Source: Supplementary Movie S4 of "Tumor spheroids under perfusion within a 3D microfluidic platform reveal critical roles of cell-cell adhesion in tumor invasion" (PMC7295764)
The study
The authors embed small tumor spheroids in a 3D type I collagen gel (1.5 mg/mL) inside a microfluidic device, with or without slow fluid flow through the gel, and ask whether this interstitial flow affects the cells. Each spheroid is a co-culture started from a 1:1 mix of human metastatic breast tumor cells (MDA-MB-231) and non-tumorigenic human breast epithelial cells (MCF-10A), grown for 5 to 6 days to about 100 µm across.

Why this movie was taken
It is the flow condition (2.0 µm/s), paired with a no-flow control movie. Only the green channel is shown: MDA-MB-231 cells expressing EGFP. The MCF-10A cells are present but not visible here. Widefield fluorescence, 10X objective, focused on the middle plane of the spheroid. Single panel, about 420 µm × 420 µm, one image every 20 min for 36 h; time zero is when flow was started, about 2 h after the gel set. There is no printed clock or scale bar, and the flow direction in the frame is not stated.

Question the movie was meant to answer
How do the MDA-MB-231 cells of a co-culture spheroid behave over time under flow, in position, shape and movement?

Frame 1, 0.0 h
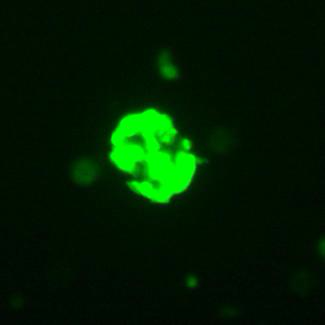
The spheroid is a mixed tissue in which two cell types compete over adhesion and motility. MCF-10A cells normally hold together through E-cadherin junctions, whereas MDA-MB-231 cells lack E-cadherin (PMC6875428), are mesenchymal, and can crawl through collagen using actin-driven protrusions, integrin grip, actomyosin contraction and matrix proteolysis. In other mixed aggregates, such a difference lets the more cohesive cells collect inside while the weaker ones move outward. The experiment asks what slow flow through the collagen adds: it could pull on cells and their matrix attachments, or redistribute secreted chemokines into gradients around each cell (PMC10995429).

At flow onset the tumor cells are still packed in one compact aggregate, roughly 120 µm across. The two-colour version of this recording shows the two types already partly separated: MCF-10A cells form one compact, off-centre mass about 80 µm wide that reaches the upper-right margin, and tumor cells wrap its left and lower sides as a thick crescent. The upper-right dark pocket therefore holds MCF-10A cells, but the lower-left one carries almost no MCF-10A signal. EGFP over the mass probably comes from tumor cells above, below or within it, so the shell is incomplete. One tumor cell appears to extend a short, thin process into the gel, an early sign of probing rather than invasion. The faint, mostly round bodies nearby are probably single tumor cells, many out of focus, already separate in the collagen.

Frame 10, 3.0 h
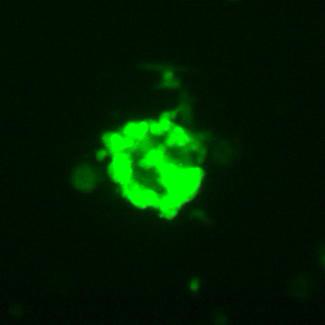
The tumor cells are rearranging around a still compact MCF-10A core and starting to engage the collagen. They close the gap in the lower-left rim and form a broken ring around a remaining central and lower-right mass, while EGFP-free pockets inside enlarge and partly merge. This is not yet clear sorting: the tumor-cell crescent was there at 0 h, and the two-colour recording shows the MCF-10A mass keeping its size over the first 2 h. MCF-10A cells fill the upper-right pocket, but only partly the lower-left one, where tumor cells may have pulled apart or left the focal plane.

The first thin process is gone by about 1 h, so that probe was transient. Others then appear at the lower margin, and a small cell or fragment separates on the left by 2 h. The single cell above changes from bean-shaped to branched by 1.7 h, indicating that it is gripping and exploring the matrix, and after 2 h the rim roughens and faint extensions reach into the gel. The spheroid and its rounded neighbours shift together by about 8 µm over the first 1.3 h, in shrinking steps. The no-flow control makes a similar decaying shift, so this is probably gel or stage settling rather than migration or a push from the flow.

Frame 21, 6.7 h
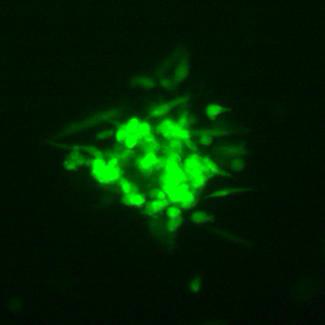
The tumor cells have moved from probing to invasion, leaving the spheroid on several sides within four hours. Small cells separate from the left rim and one from the upper right by 3.7 h, and long processes reach into the collagen on the right by 4.4 h. Spindle cells multiply after about 5 h, too quickly for division to be the main source, although some may come into focus from other planes.

One upper-right cell extends a process at 5.4 h, then its body advances to about where the tip had been and rounds into a teardrop by 6.7 h. This roughly 30 µm/h advance fits protrusion, integrin grip and actomyosin contraction. Exit in opposing directions, while the lone cell below stays put, argues against simple sweeping by flow.

The rim breaks into lobed clusters, so the earlier ring was only transient. Bright tumor cells remain inside, so sorting from MCF-10A is incomplete. Many spindles point roughly outward, possibly along collagen fibres.

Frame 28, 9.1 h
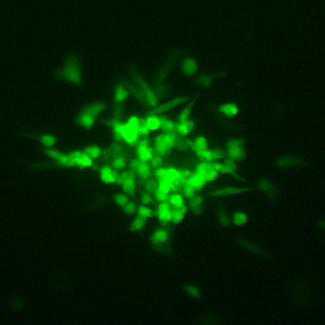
The tumor cell clusters are loosening into many separately resolved cells, while leaders and small groups push further into the collagen. The bright left cluster stretches outward by 7.1 h, splits by about 8 h and forms a short file by 8.7 h. Such cells probably share a collagen track opened by proteolysis and pulling, though the matrix is not visible. By about 8 h the cloud is slightly longer along one axis, roughly 1.2 to 1, with cells leaving at both ends.

Movement is uneven. A lower-right cell elongates and advances about 40 µm by 8.4 h, then slows and rounds up, suggesting lost traction, a pause or preparation for division. An upper-left cell, if it is the same one throughout, covers roughly 70 µm between 7.4 and 9.1 h, yet a right-hand spindle barely moves. Polarized shape alone therefore does not predict speed, and dispersal in several directions again argues against passive transport.

Inside, the lower-left pocket fills after 7.4 h as another opens up and to the right. The two-colour recording shows a dense MCF-10A core persisting through this, with MCF-10A signal in the new pocket and a thin fringe of MCF-10A cells now spreading from the core's edge. The shifting pockets therefore mainly reflect tumor cells moving over and around a cohesive core that is only beginning to fray.

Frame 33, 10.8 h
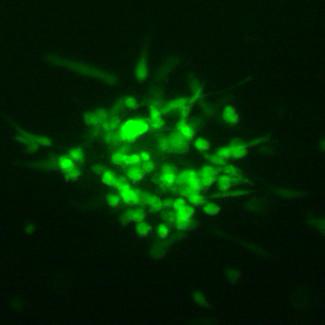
The tumor cells are now changing shape and direction within single hours, so invasion looks exploratory rather than steadily outward. The far upper-left cell stretches from a compact wedge into a spindle nearly 100 µm long, oblique to the spheroid's radius and probably aligned along collagen. Nearby, a rounded cell at 9.4 h elongates, then becomes a teardrop with a thin outward process by 10.8 h, as expected if protrusion alternates with actomyosin contraction.

The rounded lower-right cell I thought might be pausing or preparing to divide instead creeps about 40 µm back toward the spheroid, while a dimmer neighbour moves away. A small round body left of the spheroid travels roughly 60 µm in 40 min after 10.1 h; it may be an amoeboid cell on an open track or a drifting fragment, so flow cannot be excluded there.

The core keeps loosening into separate cells, yet one bright upper-left cluster stays put and compacts, perhaps retaining stronger adhesion.

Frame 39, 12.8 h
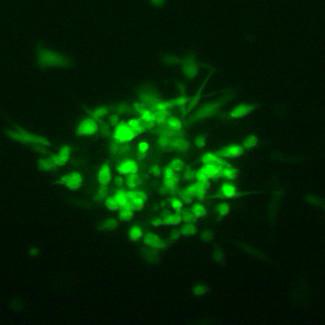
The tumor cells are completing whole crawling cycles, turning earlier protrusions into net outward movement. The teardrop cell above the spheroid moves along the line of its outward process, covering about 85 µm in two hours and reaching the field edge, fastest at first. The far upper-left spindle shortens from its spheroid-facing end by 11.8 h, leaving a compact body near its outer end, which then re-spreads as a wedge. This is what rear release and actomyosin contraction would produce once the front has gripped collagen. A nearby left-hand spindle scarcely moves.

The left-hand clump comes apart by 11.4 h, and its cells re-form as an outer pair and a trailing cell with an outward process, so contacts are brief. The bright upper-left cluster also opens into separate cells within 40 minutes, which weakens my suggestion of stronger adhesion there.

The core's EGFP-free gaps widen as its cells separate. In the two-colour recording, EGFP-poor parts of the core carry about 1.4 times the MCF-10A signal of EGFP-rich parts, so MCF-10A cells do occupy much of this space, although the darkest gap holds little of either type. Their dense core is now shrinking as MCF-10A cells spread outward from it, so both populations are dispersing.

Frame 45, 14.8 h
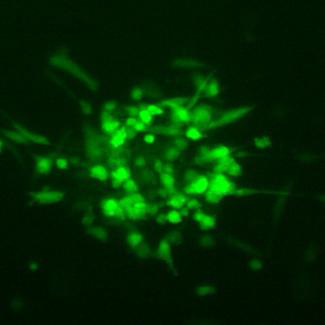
Outward invasion is proving reversible: tumor cells keep remodelling their grip on the collagen, so an extended end can become either a new front or a retracting rear. The far upper-left wedge sends its inner end toward the spheroid, is longest at 13.8–14.1 h, then pulls in its outer end. It thus shifts back roughly 30 µm, qualifying my earlier reading that these cycles yield net outward movement.

Other cells still invade. The left-hand teardrop barely moves until 14.5 h, when its outward process lengthens; within 20 minutes its body occupies that space as a spindle, probably a burst of contraction after firm attachment. A lower-right cell travels about 45 µm between 13.1 and 14.1 h, then stops, while a bottom cell newly extends outward. On the right, a thin process reaches further out by 13.5 h and later thickens near its base, perhaps as a cell body enters the track.

Cells on the right flank regroup into bright clumps as central gaps widen, so loosening is not one-way. These mixed directions favour active crawling, though flow could still bias it.

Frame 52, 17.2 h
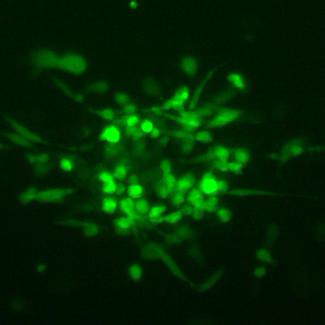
Tumor cells now often meet and follow one another, so invasion partly reuses paths through the collagen. A cell leaves the upper-left flank, covers roughly 50 µm by 15.5 h and reaches the inner end of the far upper-left spindle. The joined, elongated form persists until 16.8 h, then shortens outward within 20 minutes into two rounded lobes. These are probably two cells contracting along one track, though a single cell's retraction or division cannot be excluded in this out-of-focus view.

Below the spheroid, one cell becomes a long spindle whose tip nearly meets the lone outer cell, now also elongated. On the right, a cell advances about 35 µm by 16.1 h, then stalls as another comes up behind. The long right-hand process persists as a spindle distinct from its clump, supporting my guess that a cell body entered that track.

In the core, clumps resolve into rounded cells around wider EGFP-free gaps. Rounding could reflect weak matrix grip or mitosis, but no clear division shows.

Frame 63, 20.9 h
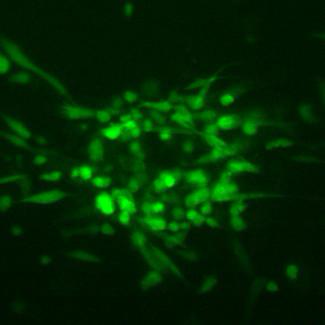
Invasion is now proceeding in files, with tumor cells leaving and others moving up behind them. The far upper-left two-lobed mass shifts about 60 µm outward by 19.5 h, reaching the field edge, while a thin spindle follows it. Between 20.2 and 20.9 h they give way to a round body and a separate spindle roughly 110 µm long, favouring my two-cell reading, although identities blur at contact. Another cell elongates from the flank behind them. Probably the leaders left a proteolysed, aligned collagen track that offers followers less resistance.

On the right, the long spindle again appears joined to its clump, so entering a track did not commit that cell to leaving. Below left, a blurred cell appears by 18.5 h, then stretches across the spheroid's radius, probably after arriving from another plane.

The core now forms a loose, broken ring around an EGFP-poor centre. In the two-colour recording the dense MCF-10A core, much reduced but still present at 17 h, has broken into separate cells by now, and they are only slightly more concentrated in EGFP-poor than in EGFP-rich areas. The centre therefore reflects tumor cells leaving a dissolving core, with loose MCF-10A cells in it, rather than stable sorting. The EGFP cloud is by now about 1.4 times longer along one axis than across it.

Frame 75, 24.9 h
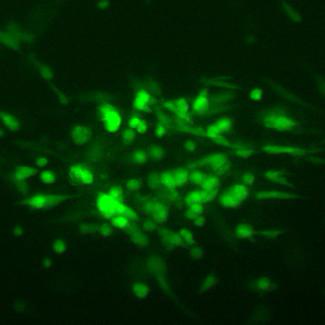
Tumor cells are converting shared tracks into separate exits, most clearly on the right. The clump there separates from the core by 23.9 h, but the long process stays joined to it until 24.6 h and only at 24.9 h lies apart as a spindle, while the clump rounds up. This suggests a cell broke contact and pulled its rear free, so the earlier attachment only delayed its departure. Above it, a cell body advances roughly 35–45 µm along its former process. Elongated cells now share one orientation more closely than at any time since cells began leaving in numbers, probably guided by aligned collagen. Flow could contribute, but elongated cells in the no-flow control align about as well along a different axis, so alignment alone is not evidence for flow.

The far upper-left spindle I took for one cell resolves by 22.9 h into bodies strung along a line, more likely a file of cells, though one may be a trailing fragment. The flank cell behind them appears to retract and join a compact cluster by 24.2 h, so following is not obligatory.

A round upper-right cell shifts about 35 µm, mostly before 22.9 h, without elongating, suggesting amoeboid movement. Below, another stays round for over three hours without dividing, probably weakly adherent rather than mitotic.

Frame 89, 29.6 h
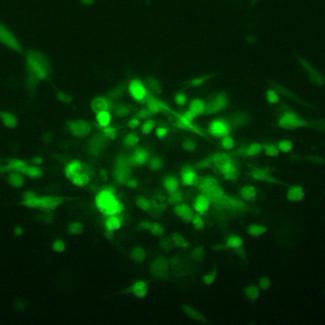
Many invading tumor cells are contracting and rounding in their tracks without withdrawing to the core. On the right flank, the nearly parallel spindles shorten: the longest bunches up by 25.6 h, and by 29.6 h that track holds a file of rounded cells. The spindle below rounds near its outer end, about 25 µm further out, by about 27.3 h. Outside the core, the elongated share falls from about 35% of resolved cells at 20–25 h to about 28% now. Probably their rears released while the fronts lost or rebuilt collagen grip; a shift toward amoeboid behaviour is possible.

Exit continues locally, but overall spreading nearly stops: half the EGFP signal lies within about 97 µm of the centre at both 27 and 29.6 h, although cells crossing the field edge could hide some growth. Below the spheroid, a process separates as a spindle by 25.6 h, then creeps about 30 µm outward. At lower right, another spindle appears beside a lone round cell by 26.6 h and rounds by 28.9 h; that pair formed by arrival, not division. The long-rounded bottom cell is linked to a blurred neighbour by a faint bridge at about 28 h, and a thin process points outward from it by 28.9 h; this could be its own or a second cell squeezing past.

The upper-left trailing body shrinks and is left behind, favouring a fragment. The right-hand clump disperses, while a branched cell persists in the upper core, so some cells stay anchored.

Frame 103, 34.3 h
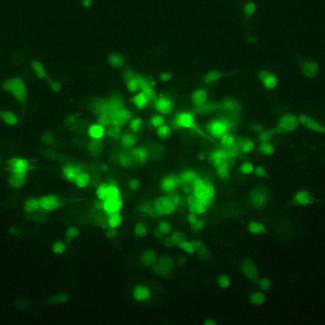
Tumor cells keep dispersing singly while others regroup, so late invasion combines exit, pausing and renewed contact without further overall spread. Below the spheroid, the apparent process of the long-rounded cell separates by 30.3 h and travels about 60 µm as a spindle, while the round body stays put; it was most likely a second cell squeezing past from the neighbour behind, though a daughter cannot be excluded.

At lower right, a branched cell polarizes, crawls about 40 µm outward, then broadens. From the upper flank, a cell extends outward by 31.3–32.6 h and ends up as a separate round body, probably after releasing its rear. The branched upper-core cell loses its far arm but keeps one long process, anchored without advancing.

Meanwhile, scattered cells in the lower-right core gather into a compact arc by 33.6 h. Tumor–tumor adhesion or crowding around MCF-10A cells could cause this, though focal shifts may contribute. Right-flank cells stay mostly rounded, and across the outer region only about one cell in five or six is now elongated. Cell steps are also shorter than at 13–25 h, roughly 5.5 against 8 µm/h. Rounding and slowing together suggest weaker traction on the collagen, but neither adhesion nor contraction is reported here.

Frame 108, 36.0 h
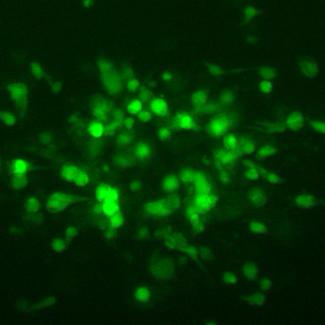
Tumor cells finish the movie still crawling, with some leaving while others round up or regroup. On the upper-left flank, an out-of-focus cell or small group draws out of a diffuse mass and shifts roughly 40 µm outward, meeting the round body that left earlier. On the right, two cells briefly join end to end at 34.7–35.0 h, then part as the leader moves toward the field edge, so their contact is weak. At lower right, a core cell extends a thin outward process.

The long process of the upper-core cell disappears between 34.7 and 35.0 h while its body stays put; its grip on collagen probably failed, so its anchorage was only temporary. Nearby, elongated cells gather and round up. The lower-right arc persists, so that regrouping was not merely a passing focal shift.

Over 36 h the compact spheroid has become scattered cells and small clumps around an EGFP-poor centre, with MCF-10A cells intermixed throughout in the two-colour recording. The cloud is about 1.3 times longer along one axis, but equally filled at both ends, which supports active invasion over one-way sweeping. Tumor cells also leave the no-flow control spheroid, and its cloud is even more elongated, so neither exit nor an elongated cloud can be credited to flow. There, however, most emigrants stay long spindles and the core stays compact.

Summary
MDA-MB-231 cells invade collagen by cycling between protrusion, integrin grip and actomyosin contraction, probably helped by proteolysis; these mechanisms are known from other work, not imaged here. At 0 h the tumor cells formed a thick crescent around a compact, off-centre MCF-10A mass, visible in the two-colour version of this recording. By 3 h they formed a broken rim and sent out short probes, and between 3.7 and 6.7 h cells left on several sides. By 9.1 h the mass had loosened into separate cells. From 10 to 15 h, bodies advanced along former processes, but some cells reversed. From about 15 to 25 h cells met, followed one another in files and parted, while the MCF-10A core itself broke up by about 21 h. After about 26 h overall spread levelled off and more cells rounded up, while some still left and some core cells regrouped. By 36 h both cell types were scattered and intermixed, with no stable tumor-cell shell.

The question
The movie answers the descriptive question clearly, within one focal plane. In position, tumor cells go from a 120 µm spheroid to separate cells on all sides (9.1 h); the first reaches the field edge by 12.8 h. The cloud becomes about 1.3–1.4 times longer along one axis, yet is nearly equal at both ends by about 21 h. In shape, spindles are most prominent among the first leavers (4–6 h); afterwards only about a third of resolved outer cells are elongated, falling to under a fifth after 30 h. Movement is intermittent, with single bursts near 80 µm/h, pauses and reversals, and slows late. In the no-flow control, tumor cells also leave, but about 80% of the outer cells stay elongated, steps are shorter, and tumor and MCF-10A cells keep a compact core. Flow is thus associated with rounder, more mobile tumor cells and a dissolving core. Each condition is one spheroid, and the flow direction is unknown, so cause and upstream or downstream bias remain untested.

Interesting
1. Tumor cells are rounder here than in the control from about 8 h, and round further after 25 h. Under shear in another assay, MDA-MB-231 cells become rounded, amoeboid and faster (PMC9065582); lost matrix grip would look similar. I am fairly sure of the rounding, unsure of its cause. Test with F-actin and mitotic reporters and ROCK or protease inhibition in replicate spheroids.

2. The cloud and its spindles share roughly one axis, but the control is even more elongated along a different axis. Collagen may be aligned by cell traction, gel casting or flow. Confidence is high for the elongation, low for the cause. Test with collagen reflection imaging and by rotating flow relative to the casting axis.

3. The MCF-10A core disperses under flow but stays compact in the control. Flow may loosen MCF-10A junctions, or departing tumor cells may open the core. Confidence is high for the difference between these two spheroids, low for the mechanism. Test with E-cadherin reporters and MCF-10A-only spheroids under flow.

